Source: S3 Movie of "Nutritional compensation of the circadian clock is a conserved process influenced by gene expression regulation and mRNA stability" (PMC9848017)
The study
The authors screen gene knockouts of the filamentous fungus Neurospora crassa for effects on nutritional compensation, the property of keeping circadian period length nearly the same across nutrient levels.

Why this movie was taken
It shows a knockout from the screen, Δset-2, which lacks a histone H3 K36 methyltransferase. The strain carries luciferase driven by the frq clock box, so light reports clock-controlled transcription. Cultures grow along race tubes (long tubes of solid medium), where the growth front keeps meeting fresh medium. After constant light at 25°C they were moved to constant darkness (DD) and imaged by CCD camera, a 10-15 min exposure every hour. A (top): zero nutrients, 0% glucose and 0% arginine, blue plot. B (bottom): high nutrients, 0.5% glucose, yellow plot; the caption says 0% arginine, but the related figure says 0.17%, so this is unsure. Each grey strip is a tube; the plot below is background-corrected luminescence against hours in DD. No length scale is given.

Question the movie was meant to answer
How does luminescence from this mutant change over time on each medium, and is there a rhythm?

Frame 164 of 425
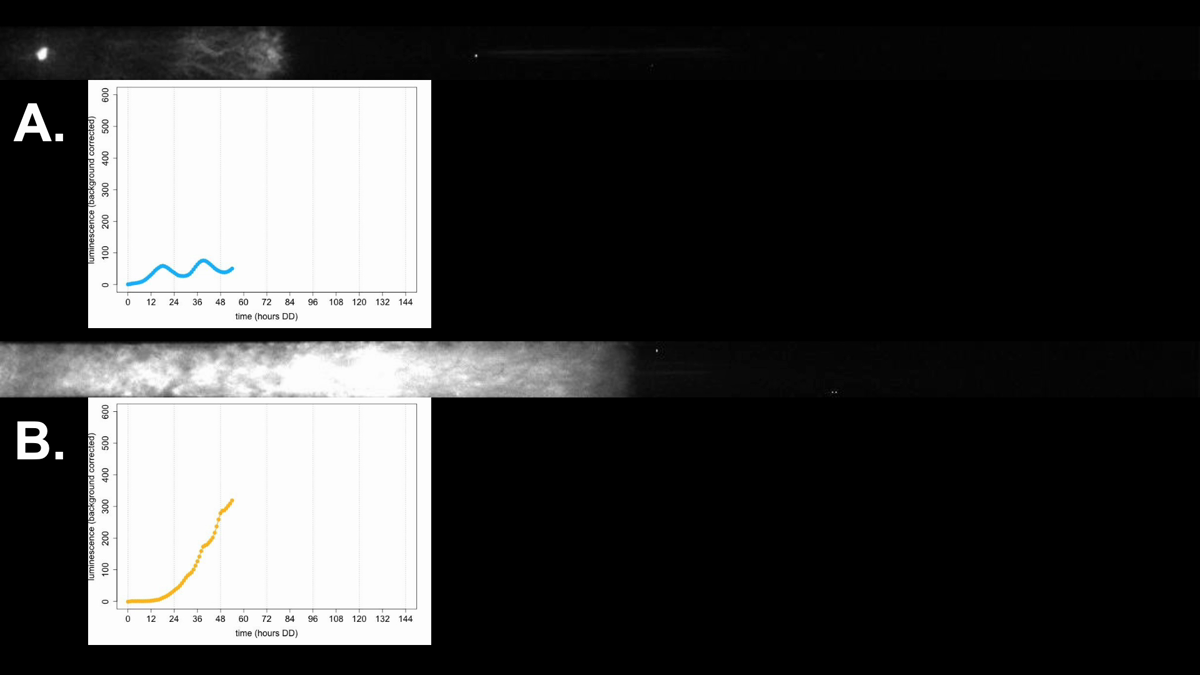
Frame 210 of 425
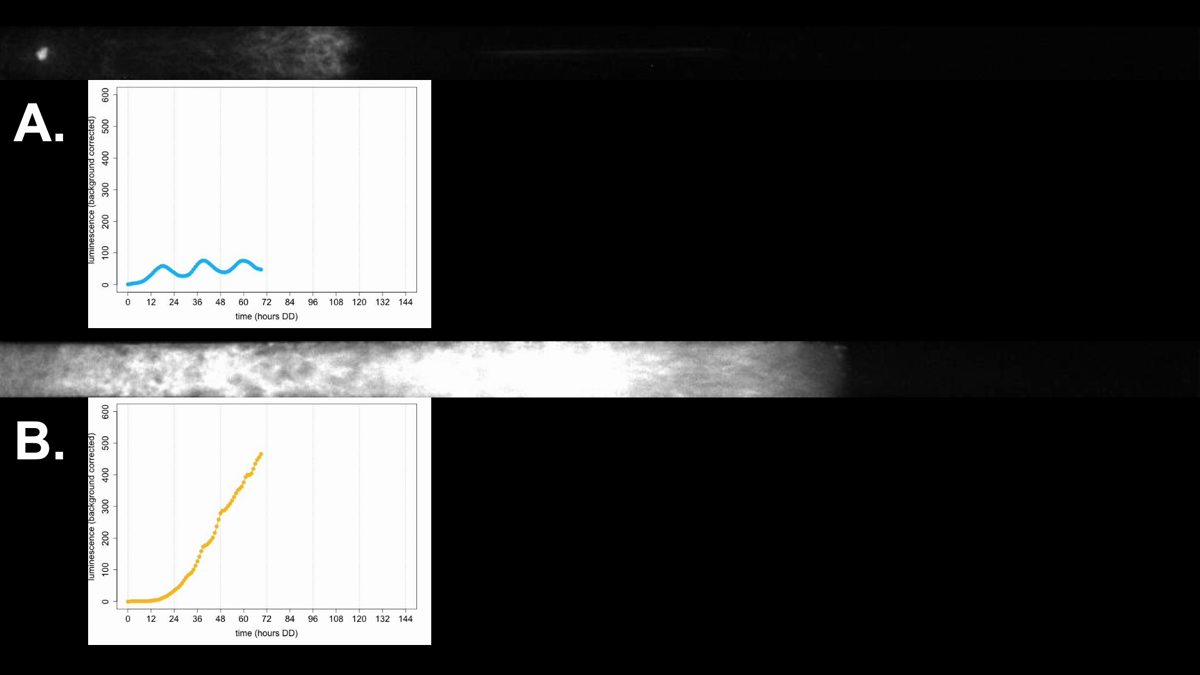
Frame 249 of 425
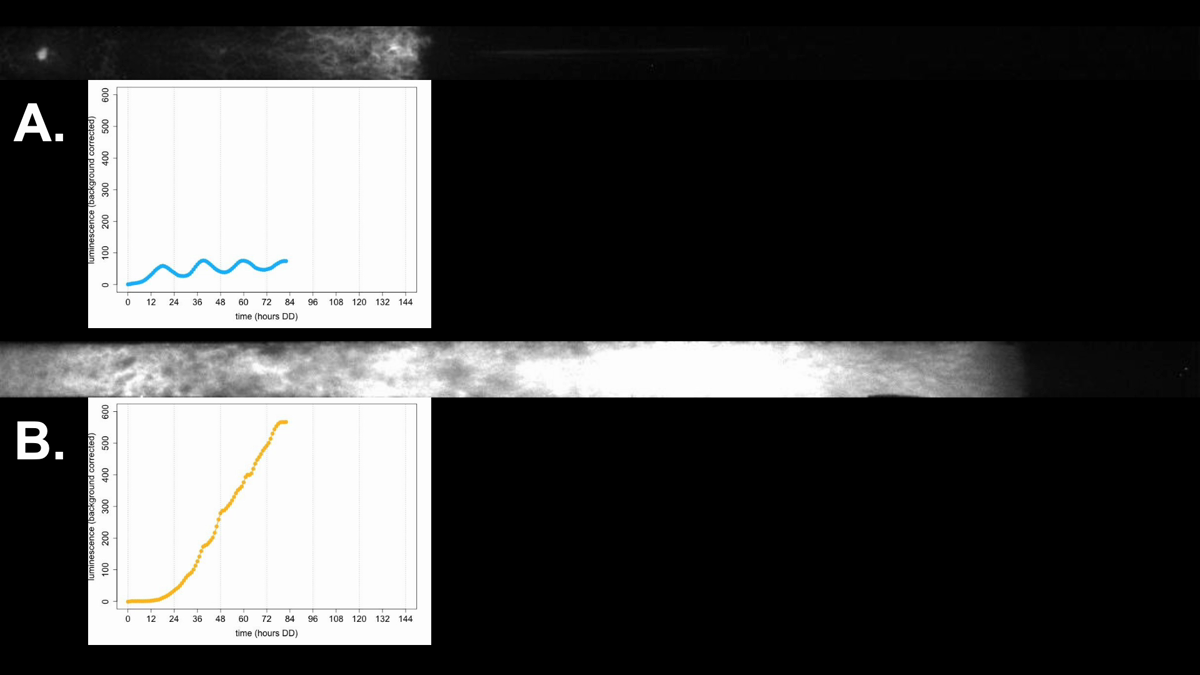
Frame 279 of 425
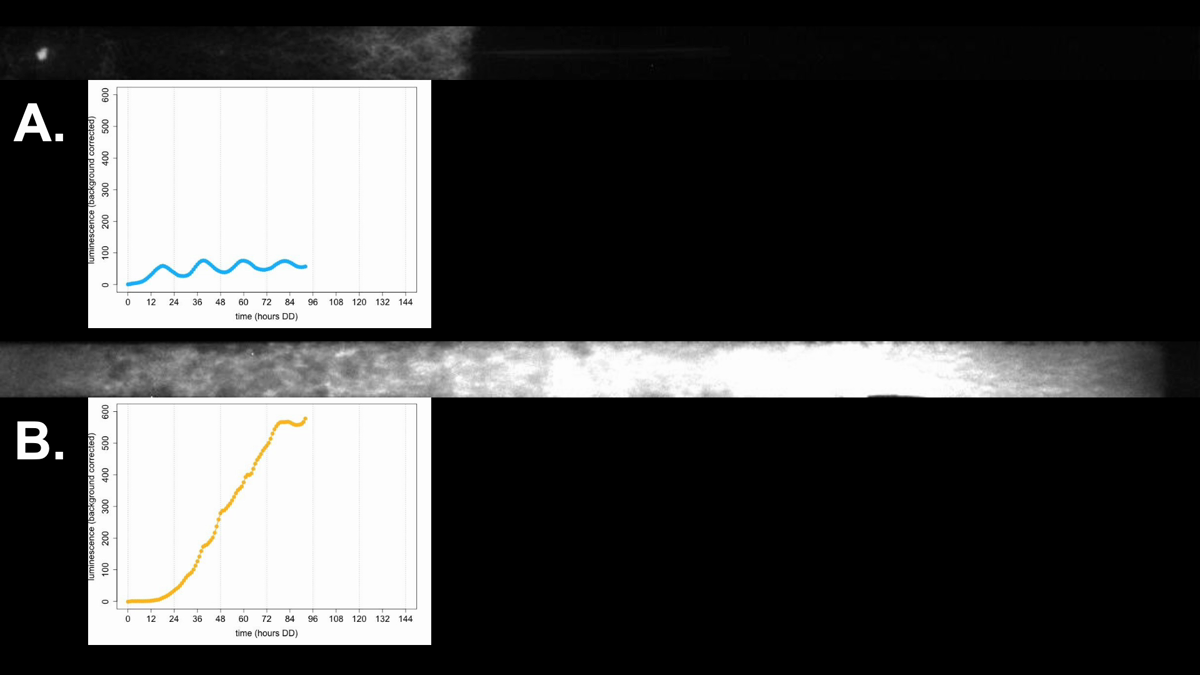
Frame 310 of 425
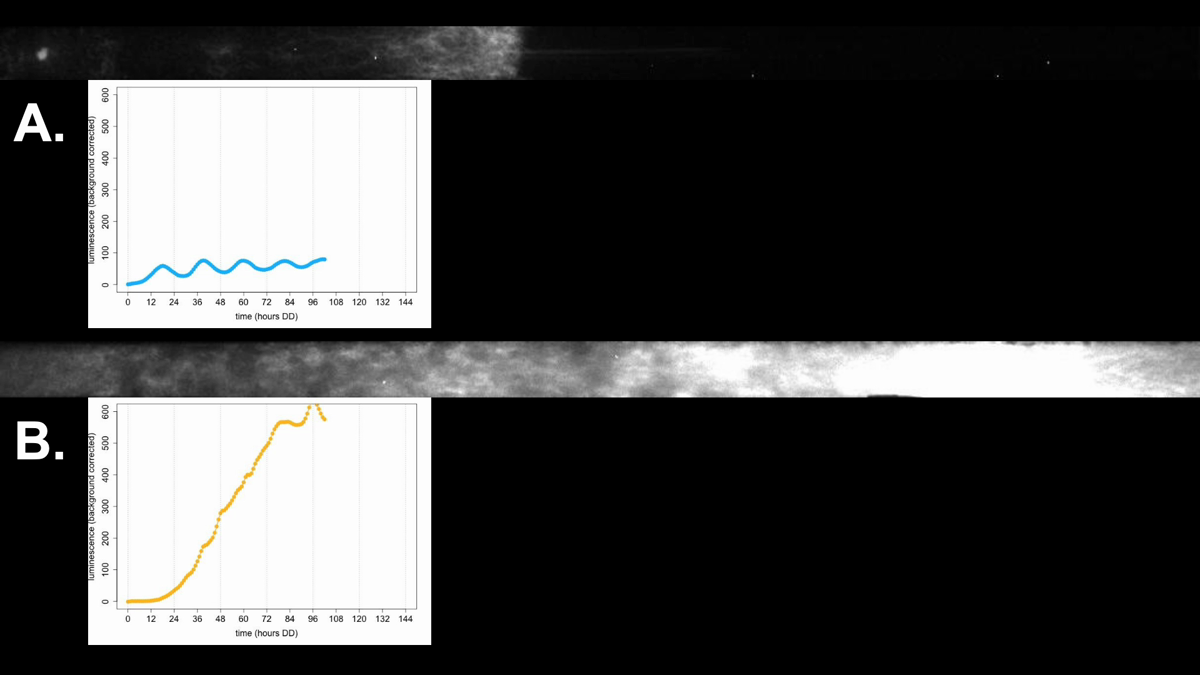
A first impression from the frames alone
Light on glucose may be organised by hyphal age, so a travelling phase wave could cancel in the colony total. Seen: the brightest zone moves at front speed and lies where the front stood about 16-19 h earlier. Its trailing edge sweeps forward as a wave of dimming through hyphae that do not move, and stretches behind later partly rebrighten. Inference: each stretch may start a bright-then-dim programme when it is laid down. If that programme is a clock with phase set by hyphal age, the summed trace would look arrhythmic while each place cycled. Reporter build-up and later nutrient, oxygen or luciferin loss would give one age-locked pulse without a clock. Against a pure phase wave, several stretches crest together near 118-119 h.

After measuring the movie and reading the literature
"Arrhythmic" mutant still pulses in its oldest tissue
In one glucose tube of a fungal mutant called arrhythmic, a bright band follows the growth front at a fixed tissue age, and the oldest tenth of the tube also pulses about every 19 hours, a rhythm that the whole-tube light hides and whose cause is untested.

This rests on one glucose tube, clipped to 8 bits, with no constitutive reporter in this strain and no glucose measurement. What is seen is therefore firmer than any cause.

On glucose the Δset-2 colony carries a bright zone behind its front. The zone is locked to hyphal age: 49 of 49 measured positions fit a rise to the display ceiling about 16 h after the front passes, with slope 1.0, and 39 leave it at about 37 h. The first reader's 16-19 h is where clipping starts, not a peak; up to a third of the strip is clipped.

The later rebrightening is real but follows the clock on the wall. Across 44 positions the minimum falls near 113 h in darkness, almost regardless of age. That may be shared environment, or the front leaving the field; the replicate average in Fig 5A dips at the same time.

Does each stretch run its own clock from birth? Beyond 160 px neither alignment is strong: 0.38 in clock time, 0.16 in age, over 67 pairs. A 10% age-locked rhythm would have shown; 5% would not.

The colony total can nevertheless hide a rhythm. In the oldest tenth of the tube, 5 of 6 bins show four raw crests, near 60, 80, 98 and 119 h. The period is about 19 h, and none of 200 drifting surrogates fits as well. Simple linear detrending, the method described in the authors' reply, gives only 0.38. Just 1 of 5 testable windows is rhythmic; five more are too clipped. Fine mycelial texture pulses with the mean, so stray light is unlikely. The same method recovers the published old-tissue period of Δcpsf6, 17.2 against 17.3 h.

Within this small region crests do lag with age, by 0.72 and 0.61 h per hour at first and 0.35 later. So a small, shrinking phase gradient exists, which partly favours the first reader, but it spans about 120 of 1,200 px and cannot be shown to cancel a whole-tube rhythm. Agreement with the starved tube is moderate (0.44-0.51).

The paper calls this mutant arrhythmic at high nutrients from whole-tube light, although a reviewer suspected masking. It applied old-tissue analysis to Δcpsf5/6; I found none for Δset-2. Regional rhythms are thus known there, and only this case is new. Release by glucose depletion is attractive, but weak crests at 40-49 h and confinement to the inoculation end leave an inoculum effect open. The four raw glucose tubes, analysed by region, would decide.

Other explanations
(a) First reader's phase wave set by hyphal age, cancelling in the total: 0.15. For: within the rhythmic 120 px the first two crests do lag with age (slopes 0.72, 0.61), a real small phase gradient. Against: it is below 1 and shrinks to 0.35 by the third crest; beyond 160 px pairs correlate 0.38 in DD and 0.16 in age time (67 pairs), where an injected 0.1 age-locked rhythm gives 0.55 in age; 0.05 could not be separated. Neither alignment is strong. Ages 16-37 h are mostly clipped. 
(b) Stray light: 0.05. Texture test and all four row quarters argue against; dark medium varies about 1-2 grey levels. 
(c) Camera or temperature: 0.08. x 100-200 lacks the rhythm at the same hours (p 0.68). But the shared 113 h minimum, also visible in the replicate average of Fig 5A, could be system-wide or follow the front leaving the field (after ~96 h). 
(d) One-shot pulse with no clock: unlikely in the oldest 100 px (four crests), not excluded elsewhere. 
(e) Inoculum or tube-end effect: 0.35; the rhythm is confined to the inoculation end, and I cannot separate age from position.

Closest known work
Nearest: PMC9848017 (the source, opened). Same: this tube; masking suspected by a reviewer; regional rhythms in old tissue shown for Δcpsf5/6 and control on arginine, and for prd-1 (front versus inoculation point). Left as new: a ~19 h modulation in old tissue of Δset-2 on glucose, n=1 tube. Sun 2016 JBC and Zhou 2013 PNAS (reported Δset-2 arrhythmia): known from citations only, not found or read. PMC12611138 (passages opened): SET-2/H3K36me3 at frq; no spatial data there. PMC10191625 (passages opened): other mutants lose rhythm under amino-acid starvation, the opposite direction. PMC11189396 (passages opened): hyphal clocks synchronised along channels with a phase shift between segments, a precedent for a small phase gradient in rhythmic hyphae. PMC9831608 (search opening only): wild-type clock robust to glucose starvation.

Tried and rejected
Withdrawn from my first draft: that the old-tissue clock is phased by DD 'and not by tissue age'; the crest slopes of 0.35-0.72 contradict so simple a statement. Linear and quadratic detrending of the old-tissue trace give only R2 0.38-0.39. First texture test (P90-P10 spread, r 0.12) spoke against a local source but mixed in the lengthwise gradient; replaced by fine texture. DD/age variance shares (0.47/0.32) rest on few positions. Fits beyond 160 px scatter from 15 to 36 h and are not read as rhythm. Bright patch at 38-40 h is transient and excluded by starting at 55 h. First script failed on import.

